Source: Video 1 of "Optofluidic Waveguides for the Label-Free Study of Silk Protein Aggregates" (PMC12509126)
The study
The authors use liquid-filled hollow-core optical fibres, which guide ultraviolet light along a microfluidic channel, to study silk fibroin protein and its aggregation without labels and under continuous flow. There are no cells; the protein is purified from silk cocoons.

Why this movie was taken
It is the transmission half of an experiment that alternates transmission and intrinsic fluorescence imaging. Silk fibroin (5 g/L) in 40% ethanol, the aggregation inducer, was mixed about 2 h earlier; t = 0 is when the syringe of water was swapped for silk (30 µL/h). A camera views the end facet of the 17 cm fibre: a central channel (30 µm) surrounded by five thin-walled glass capillaries (25 µm). Single greyscale panel; brightness is 365 nm LED light emerging from the fibre through a 357/44 nm bandpass filter. No dye or label. Exposure 10 s, one transmission image every 30 s; the printed clock is in hours. No scale bar; display scaling is not stated for the movie.

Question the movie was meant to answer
Does the ultraviolet light transmitted through the fibre change over time after the switch to silk, and if so how and when?

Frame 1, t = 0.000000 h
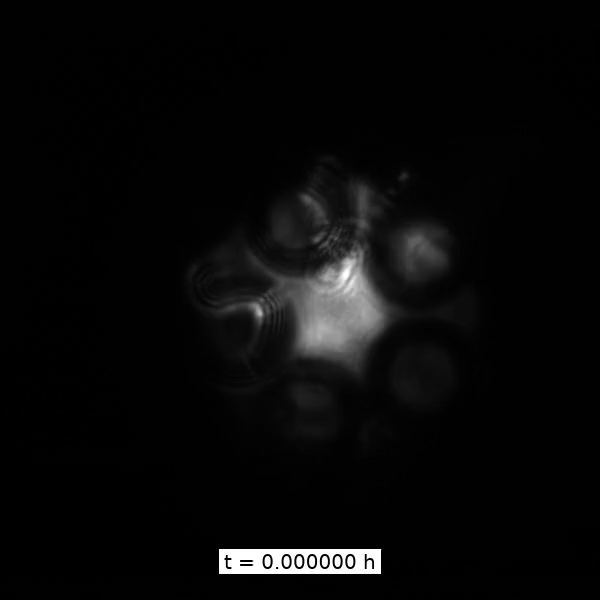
Silk fibroin, the structural protein of the silkworm cocoon, is about to enter a water-filled optical fibre. Its long heavy chain carries glycine- and alanine-rich repeats that stay largely disordered in solution but can pack into β-sheets. Ethanol weakens the chain's hydration and favours that packing, so after about 2 h of mixing the incoming silk probably already holds a mixture of soluble chains and assemblies.

The fibre is both flow channel and light guide: the five thin-walled capillaries confine ultraviolet light to the liquid core. Fibroin's tyrosine and tryptophan absorb mainly below 310 nm, so losses near 360 nm should come largely from scattering by aggregates, or from deposits on the glass that disturb guidance. A change in refractive index as ethanol replaces water could also alter transmission.

At t = 0 the syringe has only just been swapped, so the liquid in the core should still be water. The core transmits strongly, its five-cornered glow bounded by dark capillary walls, with weaker light inside some capillaries. The bright, fringed patch beside one capillary, and fringes at another, suggest light diffracting around material at or near the facet. Present this early, they are unlikely to be silk from this run. This is the baseline for judging silk's effect.

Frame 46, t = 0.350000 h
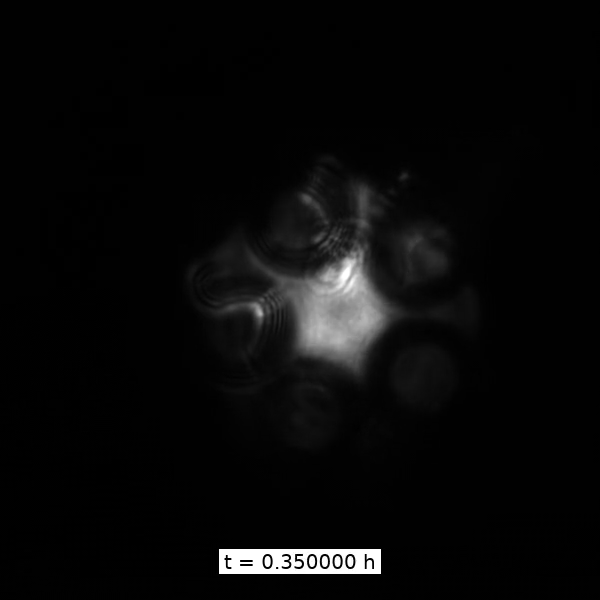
Silk has had no detectable effect on light guidance through the core over these first 21 minutes: the core's glow keeps its five-cornered shape and is, if anything, about 10% brighter than at the start, with no lasting dark patch that would suggest strong scattering by aggregates. At 30 µL/h the pump has delivered about 10 µL. The fibre itself holds only a small fraction of that, but the tubing and chambers ahead of it probably hold more, so silk has probably not arrived. The paired fluorescence recording agrees: silk's own ultraviolet emission should mark its entry, and the core and capillaries there stay at their starting level.

The weak light inside three capillaries has faded unevenly, with partial recoveries. Stray light there probably interferes in patterns that shift with small changes in coupling or temperature, so this is not evidence of silk deposition. Unstated display scaling could hide a modest uniform loss.

The fringed patches persist unchanged, supporting the view that they predate this silk.

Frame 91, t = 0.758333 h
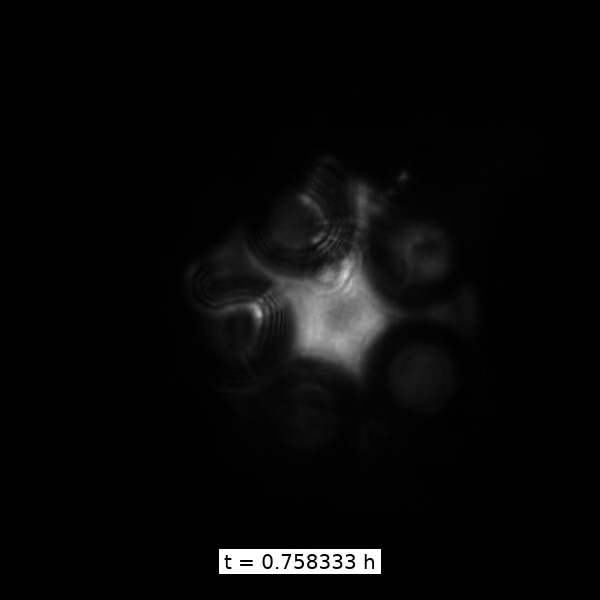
Silk's leading edge is only just reaching the fibre at about 45 minutes. The core still guides about as much light as at the start and keeps its five-cornered outline, though it has slipped roughly 15% from its brightest level near 0.55 h. In the paired fluorescence recording silk's emission stays close to baseline until about 0.7 h, then begins a faint rise in core and capillaries. The pump has delivered about 23 µL while the fibre probably holds around a microlitre, so the delay was probably spent displacing water upstream.

One event interrupts the baseline. Near 0.47 h, for less than seven minutes, the core loses about half its light and then recovers fully. The capillary interiors lose half to two-thirds, but the fringes only about a quarter to two-fifths. A lamp dip should scale everything alike, so a passing bubble or particle, or briefly poorer coupling into the liquid, is likelier. Its recovery before silk's emission appears separates it from silk accumulating.

The core's slightly darker centre varies in strength, and the capillary light shifts reversibly, which suits guided light redistributing among modes. The bright patch beside one capillary regains most of its brightness after the dip, then starts to dim again as the silk arrives.

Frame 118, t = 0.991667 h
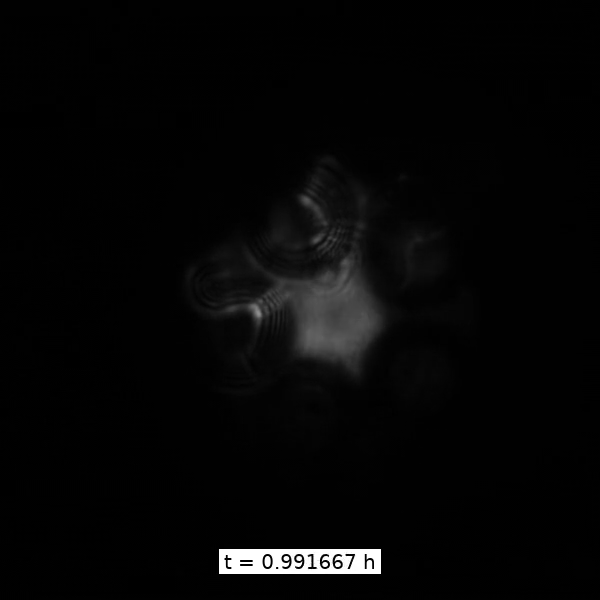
Silk has reached the fibre: after about 0.82 h the liquid core begins a sustained loss of transmission, and by one hour its glow is roughly half as bright, with no rebound. Over the same minutes silk's own emission climbs in the core and in all five capillaries of the paired fluorescence recording, so protein and light loss arrive together. The loss spreads across the core, which keeps its five-cornered outline, so light is probably being attenuated along the fibre's length, not blocked by one deposit at the facet. The bright patch facing the core, most capillary interiors and the gaps between capillaries dim too.

The fringes farther around two capillaries lose only about 10–20%, arguing against a weakening lamp or rescaled display; that light probably travels partly in glass.

Suspended fibroin assemblies scattering near 360 nm would fit. Fibroin building up on the walls, or ethanol shifting the guiding conditions through refractive index, could contribute, and the two recordings cannot separate them because ethanol arrives with the silk. Emission is still rising after more than ten minutes, longer than the couple of minutes needed to refill the fibre, which points to a front smeared by mixing upstream.

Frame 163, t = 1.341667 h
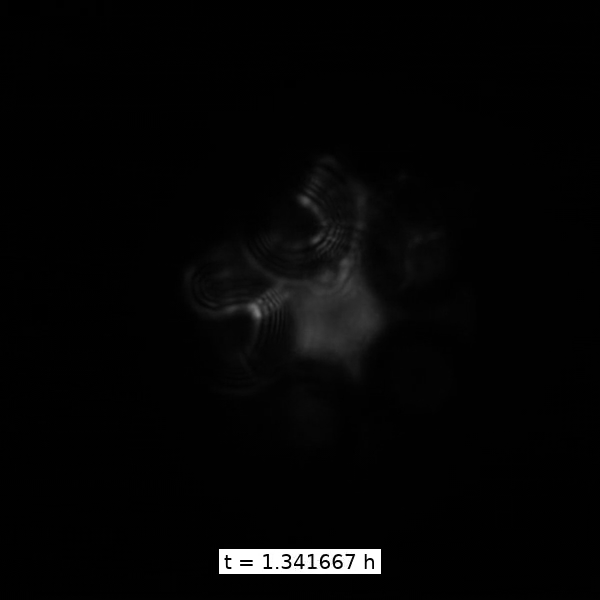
Silk continues to cost the liquid core light, but the loss is slowing. The core's glow falls by roughly another 40–50%, mostly in the first ten minutes or so, then drifts down more gently without recovering. It keeps its five-cornered outline and becomes more even as its brighter lower edge fades, still with no local dark patch. The faint light inside the uppermost capillary disappears early. The fringes dim only slightly and now outshine the core, so a failing lamp remains unlikely.

About 10 µL more has been pumped, enough to refill the fibre perhaps ten times, so a single passing plug of aggregates cannot explain this. The slowing fits a smeared front nearing its final silk concentration, with scattering assemblies replenished by flow. The lingering decline could instead mean fibroin coating the glass, or assemblies growing upstream as the ethanol mixture ages. A true plateau would favour the first; transmission alone cannot yet decide.

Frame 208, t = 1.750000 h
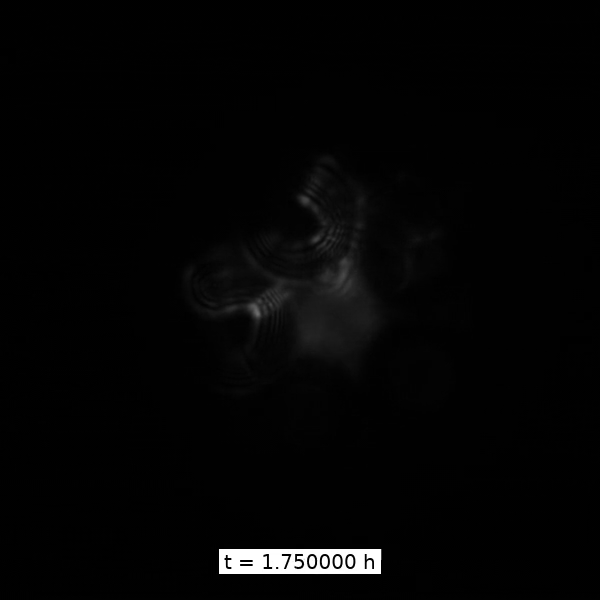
Silk continues to reduce light guidance in the liquid core, and the plateau expected of a front reaching its final concentration has not appeared. The core holds nearly steady for about seven minutes, then fades without recovery, fastest between about 1.46 and 1.63 h, losing roughly 45% of its glow overall. Its five-cornered outline persists without a local dark patch, while the fringes lose only about 15%, so the loss still looks distributed along the liquid path.

About 12 µL more has been pumped, many fibre volumes, so simple replacement of water is now a weaker explanation. The paired fluorescence recording agrees: silk's emission from the core grows only about 14% over this interval, whereas the attenuation implied by the transmitted light grows by about half if the display is linear. More silk alone therefore fits poorly, although absorption of the exciting light could flatten the emission. More likely, the incoming silk scatters more as its β-sheet-rich assemblies grow or multiply, or fibroin is accumulating on the glass. Over 17 cm, even a small rise in scattering per centimetre would dim the exit strongly. Smooth dimming cannot separate suspended assemblies from a thin, even wall coating; a water rinse could help.

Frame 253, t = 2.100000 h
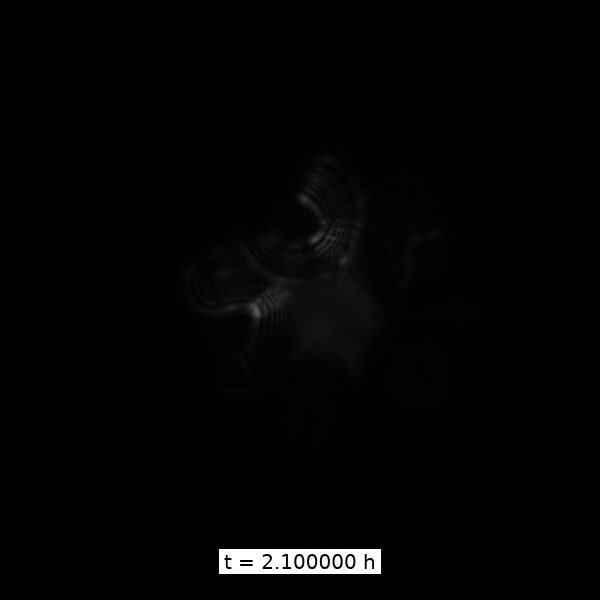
Silk has now nearly extinguished light guidance in the liquid core. Its glow falls by about half again overall, most steeply between roughly 1.8 and 2.04 h, then rebounds slightly by 2.1 h as its lower edge brightens. So small a recovery could be light redistributing among the few remaining modes, or a slightly clearer stretch of liquid passing through; it does not restore transmission. The faint five-cornered outline survives without a local block.

If display brightness is linear, each similar interval since about 1 h has removed a comparable fraction of the remaining light. Attenuation is thus still building rather than saturating, which disfavours a simple mixing tail. Silk's emission in the paired fluorescence recording rises only gently meanwhile, so silk remains in the fibre and its amount is changing less than its effect on light. Silk assemblies growing or multiplying in the ageing ethanol mixture, or fibroin continuing to coat the walls, both remain plausible.

The arcs where the uppermost capillary borders the core fade with the core, so they were probably fed by core light. The fringes farther around that capillary and at its neighbour persist, as does faint light along another capillary wall. These probably reflect light travelling largely in glass, and they still argue against lamp failure.

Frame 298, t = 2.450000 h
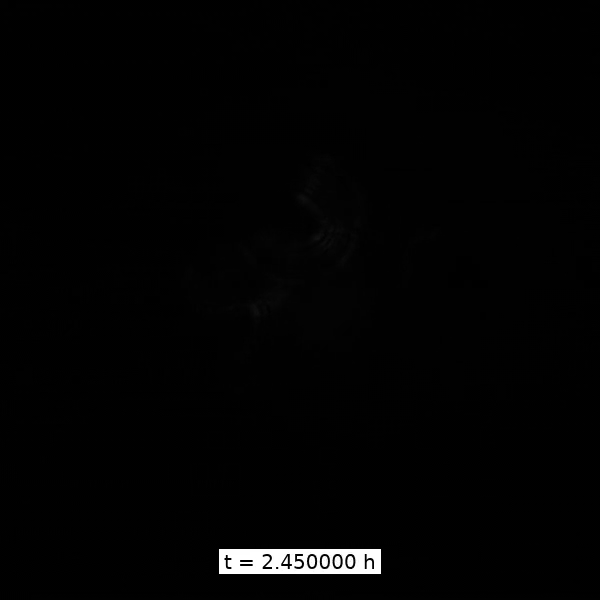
Silk's liquid path now loses its remaining light much faster: the core falls by more than three-quarters between 2.1 and 2.28 h, a loss about four times faster than before, and then flattens to a barely visible trace, about 1–2% of its starting glow. What is also new is that the light outside the core is failing. The fringes at the two capillaries are down by about half at 2.28 h and by more than 80% at 2.45 h while keeping their positions, and the faint wall light beside another capillary goes with them.

This weakens the fringes' use as a lamp check. Weaker illumination or poorer coupling could now contribute, although the earlier loss, when the core faded and the fringes held, still points to the liquid.

The paired fluorescence recording narrows the choices. Silk's emission from the core hardly changes and stays sharply outlined, so a clouded or coated exit facet is unlikely. The brightest arcs inside the capillaries, however, weaken by roughly a third over the same minutes. Silk on or inside the capillaries, scattering light guided in the glass, would fit both recordings; clouding or fouling at the input end remains possible. With the core near the display's floor, transmission can hardly show whether aggregation there continues.

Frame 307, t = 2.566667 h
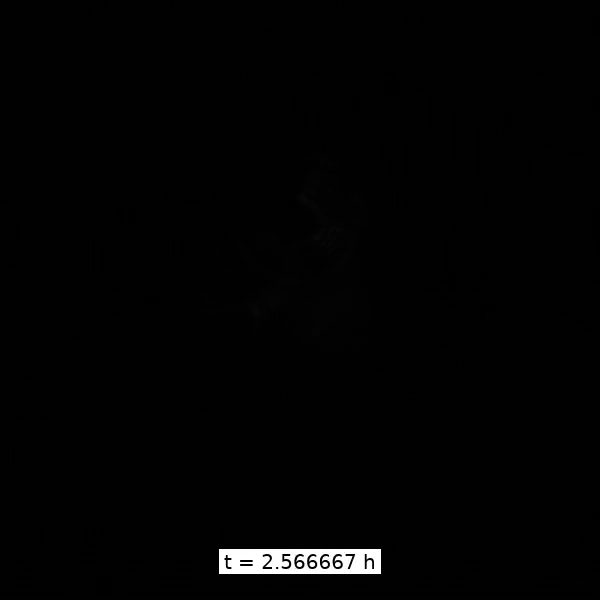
Silk-laden liquid now passes only a barely detectable trace of ultraviolet light through the core, about 1% of the starting glow, and the remaining light around the capillaries is almost gone. Over these seven minutes the fringes at both capillaries fade by roughly half again, gradually and in place, with no recovery, while the faint wall light beside the other capillary disappears. The core's trace changes little, so the continuing loss is now mainly in the glass-guided light; so near the display's floor, small differences mean little.

The parallel fading supports a shared cause over separate deposits at each fringe. Silk coating or filling the capillaries would fit, as would fouling at the input end. A film over the exit facet is unlikely, because silk's emission still leaves it sharply outlined in the paired fluorescence recording. A slow loss of illumination or coupling cannot be excluded. Only about 3.5 µL was pumped, still several fibre volumes, and no clearer liquid restored the light.

Overall, transmission held for about 0.8 h apart from one brief dip, then fell progressively to about 1% without a convincing plateau on the way. Growing scattering or fouling by silk probably explains this, but the movie shows neither aggregate structure nor whether the flow has slowed or clogged.

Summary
Silk fibroin carries glycine- and alanine-rich repeats that ethanol encourages to pack into β-sheets and aggregate. The fibre guides ultraviolet light through the flowing liquid, so even weak scattering over 17 cm should dim the exit. Fibroin itself absorbs little near 357 nm.

For about 0.8 h the core kept its glow, apart from reversible shifts in its light pattern and one brief halving near 0.47 h that recovered fully. Silk was still upstream: in the paired fluorescence movie its emission appears only from about 0.7–0.8 h. From about 0.82 h the core dimmed, to roughly half by 0.99 h, and kept fading to about a tenth at 2.1 h. It then fell faster, to about 1–2% by 2.45 h. Its five-cornered outline survived without a local dark patch, suggesting loss spread along the liquid path. Fringes around two capillaries held while the core faded, then failed between about 2.1 and 2.6 h. A trace in the core outlasted them, and no recovery followed to the end at 34.2 h. Growing or multiplying assemblies, or fibroin coating the glass, probably explain the loss. This movie shows neither directly.

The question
Yes: transmission falls strongly after the switch to silk, and the movie answers whether and when clearly. The frames at 0 and 0.758 h show similar core brightness. Those at 0.992, 1.342, 1.75 and 2.1 h show progressive loss, broken only by a slight rebound at 2.1 h, and the core is nearly black by 2.45 h. The form is a delay, a decline that slows near 1.2–1.4 h but does not stop, a faster collapse after 2.1 h, and loss of the capillary fringes. Exact percentages depend on unstated display scaling, and near-black frames hide further change. The cause is not settled: the fluorescence movie ties the start to silk's arrival and makes a fouled exit facet unlikely, but scattering, wall fouling, ethanol's refractive index and, late on, illumination or input coupling cannot be fully separated. No ethanol-only control is shown.

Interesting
First, the core keeps dimming after silk's emission has nearly levelled off. From 1.34 to 1.75 h emission from the core rises about 14%, while the implied attenuation rises by about half. Silk may still be aggregating as the mixture ages from about 3 to over 4 h; in other work methanol drives fibroin to aggregate rapidly into a dense, turbid gel (PMC12873384). Moderately sure; wall coating is the main rival, and absorption of the exciting light could flatten emission. Compare fresh and pre-aged silk, size samples by light scattering, and rinse with water: suspended assemblies should clear, while a film should remain.

Second, the fringes collapse after 2.1 h, just as the brightest arcs inside the capillaries weaken in fluorescence while the core's emission holds. Fibroin may by then be fouling or filling the capillaries; the fluorescence movie later shows a mottled texture in one capillary, from about 4.5 h. Low to moderate confidence, because the lamp or coupling could have drifted. Monitor lamp power, then inspect the facets and cut fibre by electron microscopy.

Third, silk's dimming is smooth, without dark patches crossing the core. This could mean many small assemblies or an even film, not a few large clumps. The brief dip near 0.47 h, deeper in the liquid than in the fringes, may show what one passing bubble or particle does, though a coupling slip is possible. Low to moderate confidence, since 10 s exposures average moving particles. Test with millisecond imaging, wavelength-dependent attenuation and infrared spectroscopy for β-sheet.

